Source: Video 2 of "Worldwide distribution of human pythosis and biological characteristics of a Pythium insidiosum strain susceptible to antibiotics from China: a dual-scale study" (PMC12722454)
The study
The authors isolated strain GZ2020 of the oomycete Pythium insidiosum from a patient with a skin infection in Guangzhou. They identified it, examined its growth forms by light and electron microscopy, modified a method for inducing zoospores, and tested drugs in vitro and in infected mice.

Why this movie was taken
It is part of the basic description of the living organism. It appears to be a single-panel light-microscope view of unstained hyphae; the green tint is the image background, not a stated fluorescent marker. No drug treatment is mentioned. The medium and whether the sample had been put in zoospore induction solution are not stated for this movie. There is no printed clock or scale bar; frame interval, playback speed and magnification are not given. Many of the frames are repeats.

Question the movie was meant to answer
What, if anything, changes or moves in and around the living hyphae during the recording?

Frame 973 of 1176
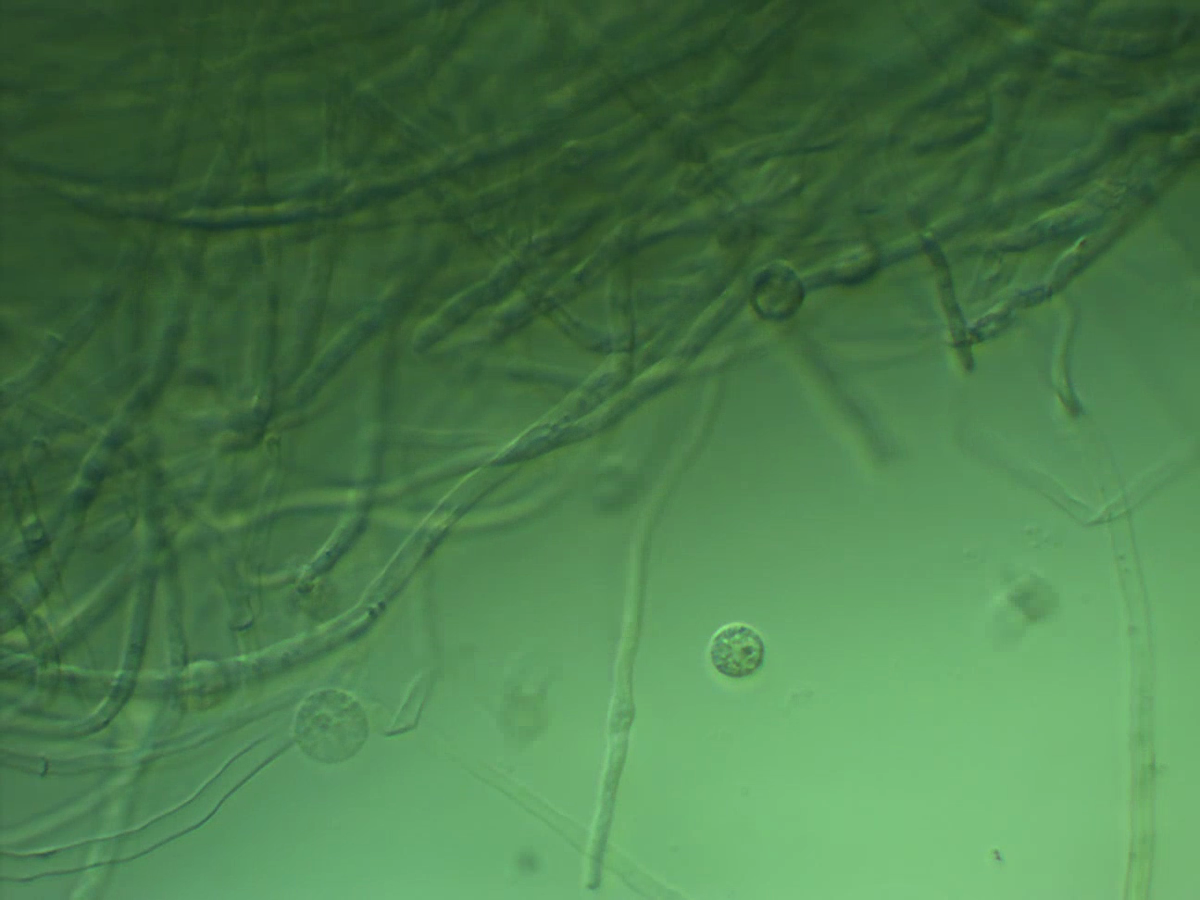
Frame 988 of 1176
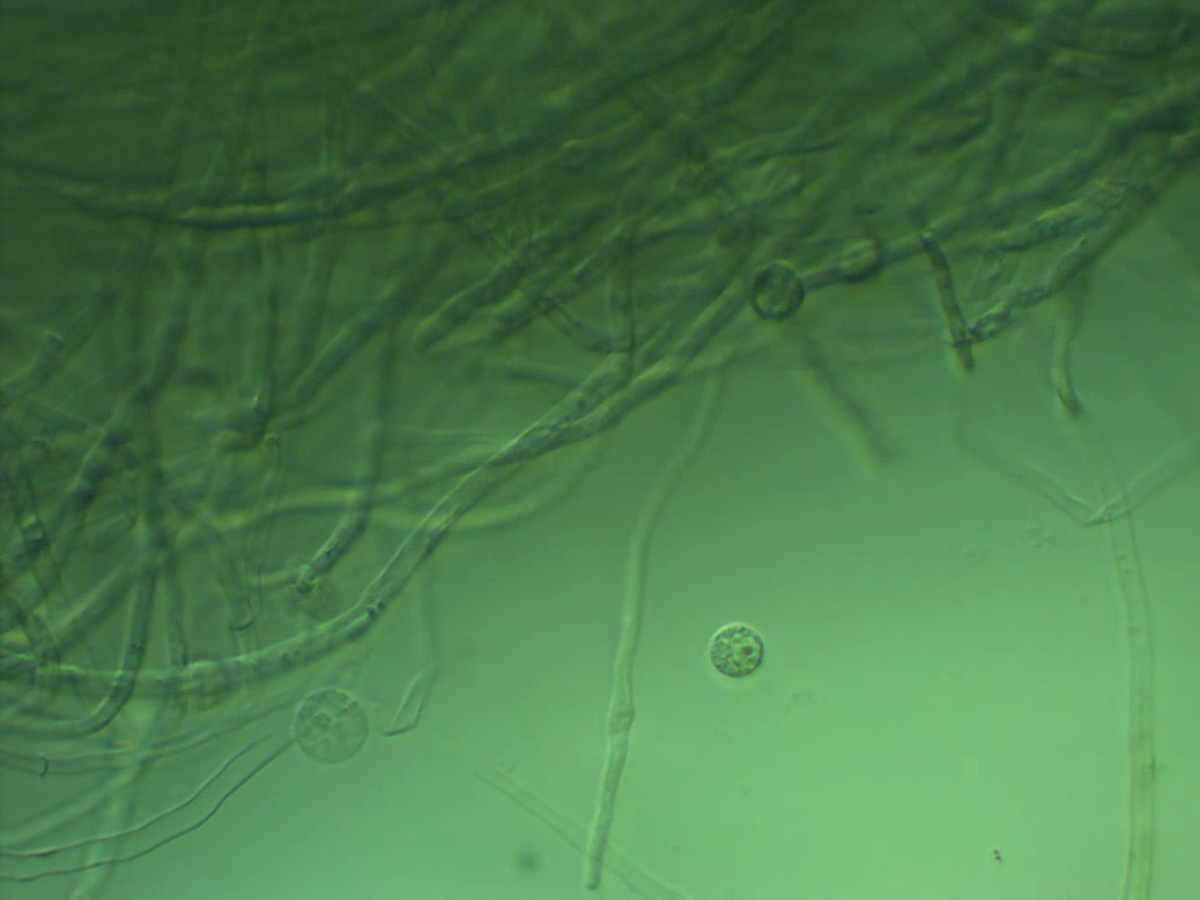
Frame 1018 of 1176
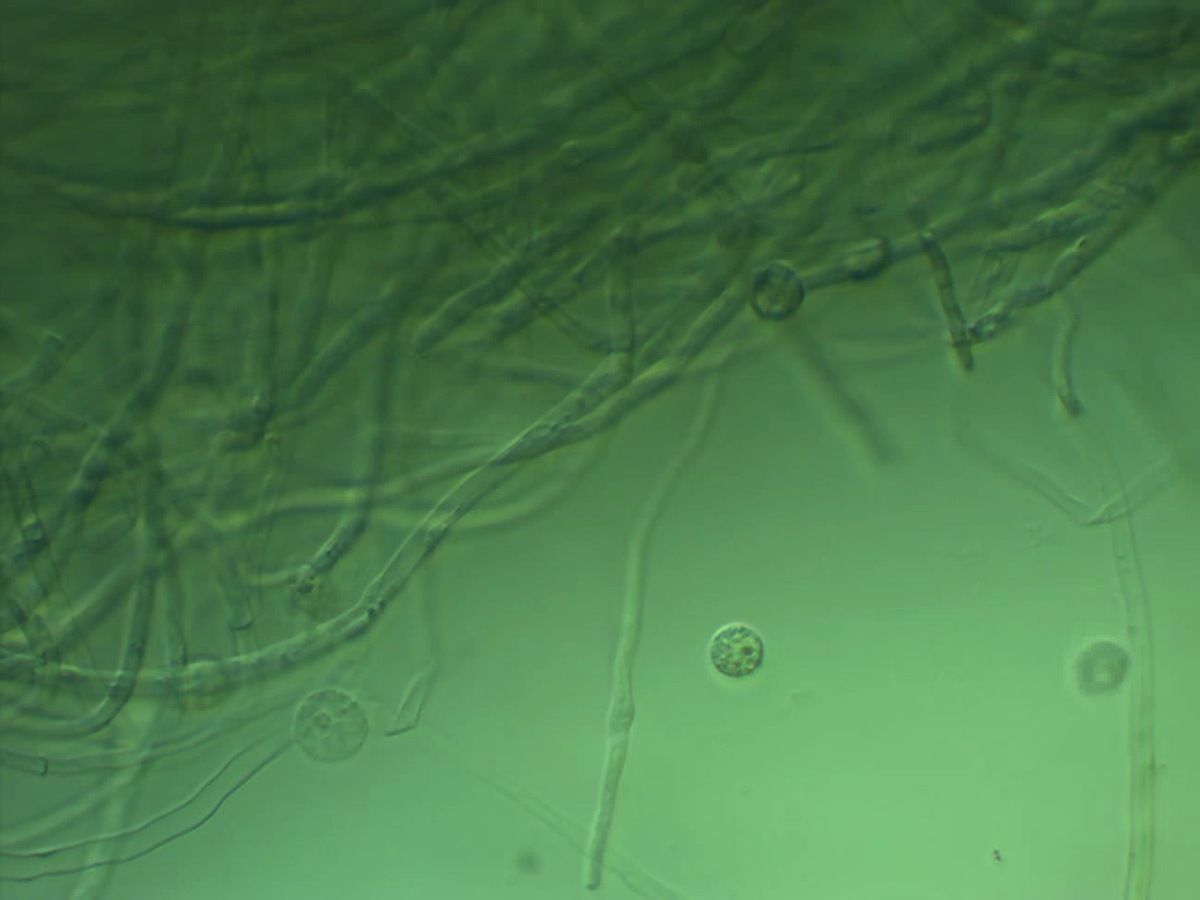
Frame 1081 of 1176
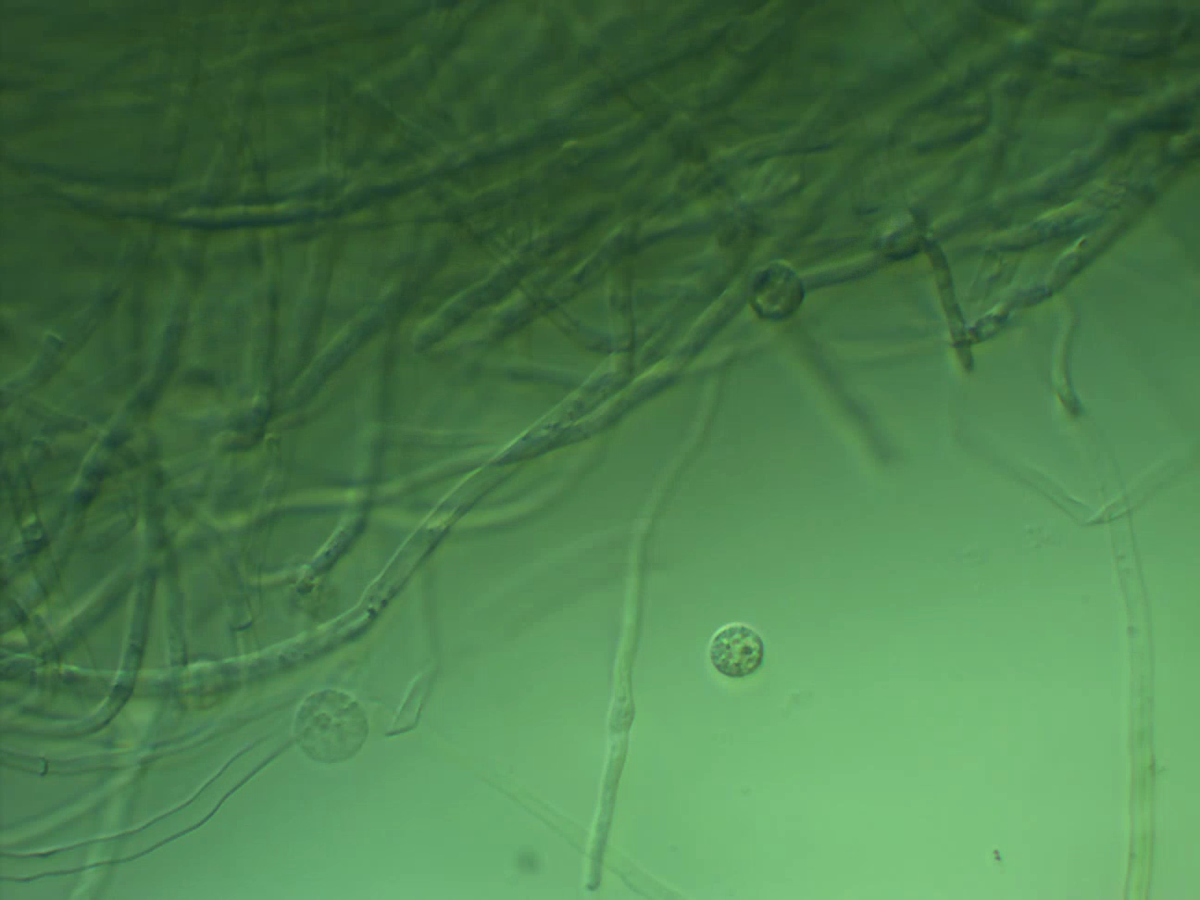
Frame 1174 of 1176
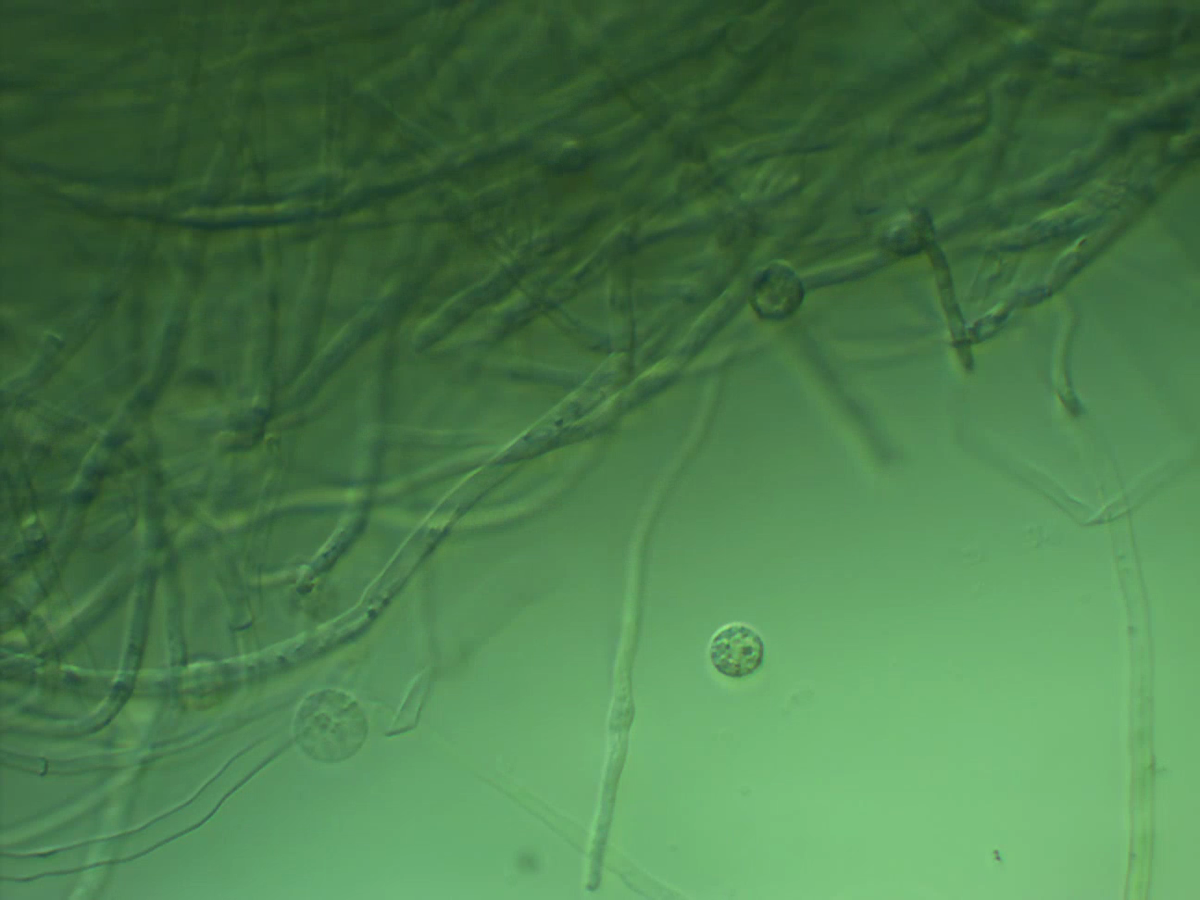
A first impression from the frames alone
A cell attached to a hypha creeps along it by about its own width, then rounds up at a hyphal junction. Seen: the cell rests between the ring-like body and the short dark hypha until about 1018. It is drawn out toward the junction at 1039, lies against the short dark hypha at 1073, and stays there rounded and granular to the end. The hypha it leaves is smooth, so it is a separate cell. Known: oomycete zoospores swim with two flagella and lack a wall until they encyst, so they can change shape. Inference: this slow displacement along a surface, with changing outline, is unlike the fast dashes of the swimmers. It may be amoeboid squirming, surface gliding, or flagellar pushing by a partly adherent cell that searches for a site and stops at a crevice between hyphae. Such movement on the organism's own hyphae is not mentioned in the background. Another protist crawling on the hypha is not excluded.

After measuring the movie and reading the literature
A settled cell slides along a hypha
In one movie, one of three cells that settled against hyphae, probably swimming spores, slid along its hypha by about its own length and stopped where another hypha crosses; what moved it could not be tested, though weak pushing by its flagella is the likeliest guess.

The cause of this movement is untested: no flagella can be seen, no clock or sound scale exists, and only one of three settled cells shows it. The movement itself is real.

A cell sits on a hypha between a ring-like body and a short dark hypha, then slides to the junction and stays. The ring body holds within half a pixel while the cell goes about 54 px, roughly a body length, and a kymograph shows one unbroken track. Drift, focus change and a swapped cell are excluded.

Three corrections matter. The cell arrived fast from the junction side between frames 805 and 821, so it later moves back toward where it came from. The slow movement starts near frame 971, not 1019, peaks at about 1 px per frame at 1051-1063, and fades at the crossing hypha. And the cell is not drawn out: front and rear each advance about 40 px between 1013 and 1071. It is spindle-like on landing and rounder at the end.

A zoospore is the likeliest identity, since swimmers of similar size cross the field. The first reader set the creep apart from the swimmers' dashes. That contrast is weaker than it looks: a swimmer tracked in the same frames has steps of 15-16 px per frame, but also some of about 1 to 5.

The other two settled cells do not repeat it. One, at frames 591-697, shifts about 18 px, mostly across its hypha, then blurs and is gone, probably swimming off. It suggests that a held cell can still be motile, no more. The one in Video 1 does not move over some 70 frames.

My guess is weak flagellar pushing by a loosely held zoospore, stopped by an obstacle (about 55%). Passive shift stands at about 20%: neighbouring hyphae moved by up to a few pixels, and contact by an out-of-focus swimmer was checked only in sampled views. Gliding or squirming stands at about 15%. One stop cannot show a search for a crevice.

The paper does not describe the event. It reports swimming for about 20 minutes, loss of flagella and resting spores, and captions this video as protoplasm flow, which does not fit a bulge that appears after a fast approach. Its figures show spores beside hyphae only as stills. The nearest paper I opened reports short erratic displacement of settling Phytophthora zoospores in aggregates. What is left as new is one smooth slide along the organism's own hypha, in one cell, without a mechanism. I score it low.

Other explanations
(a) Amoeboid squirming or adhesive gliding of a wall-less zoospore. For: smooth slow track near the hypha line; outline changes from spindle to round over the stay. Against: no protrusion resolved; both edges advance about 40 px. View-to-view r of 0.94-1.00 is only weak evidence against small shape changes. About 15%; mostly gliding. (b) Passive shift: a tethered cell or bent hypha relaxing, or stirring by swimmers. For: neighbouring hyphae move by 0.6 px to a few px. Against: 54 px of travel with the ring body fixed; no swimmer seen at the cell in the sampled views of a check. Limit: the swimmer detection in a check covered only y of 400 or more, not the cell's own area (y about 250), so contact by an out-of-focus swimmer is not ruled out. About 20%. (c) Protoplasm plug inside the hypha. For: the paper's caption. Against: bulge wider than the hypha, appears after a fast approach, drifts about 9 px off the hypha line. About 3%. (d) Another protist: culture purified, size like the swimmers. About 5%. (e) Drift, focus, splice or swap: excluded by; about 2%. Search for a crevice: one stop, not testable.

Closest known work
Nearest opened: PMC7409359 (passages). Phytophthora parasitica cells in K+-induced aggregates keep the zoospore's ellipsoidal shape and show rotation or short erratic displacement, read there as flagella still present. Same: small displacements of settled oomycete zoospores before rounding. Different: genus, aggregates, erratic rather than along a hypha. Left as new: one smooth one-body-length slide along a hypha of the organism's own mycelium, in one cell. Also opened by passages: PMC7718214 (zoospores explore sand-grain surfaces, then lose flagella, release adhesive, encyst), PMC9068220 (flagellar thrust, stops and turns of free P. parasitica zoospores; grooved body), PMC9029071 (P. insidiosum zoospores adhere to wounds and encyst), PMC12223298 and PMC11390559: no movement on hyphae in the passages read. Listing only: PMC7213984 (chytrid zoospores crawl with actin; different lineage). Seven searches listed no such report; older closed Pythium papers could not be searched.

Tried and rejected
Drift and focus: too small. Cell replacement: continuous track. Hypha carrying the cell: edges move a few px at most. Being drawn out: rejected by edge positions. Repeat in Video 1: none. Second cell as a repeat: rejected, it moves mostly across its hypha. Speed as proof of a separate kind of movement: dropped, because a swimmer also has slow steps. Absolute speed: no clock, doubtful scale bar. Mask area and short axis: change with the background used, not relied on.

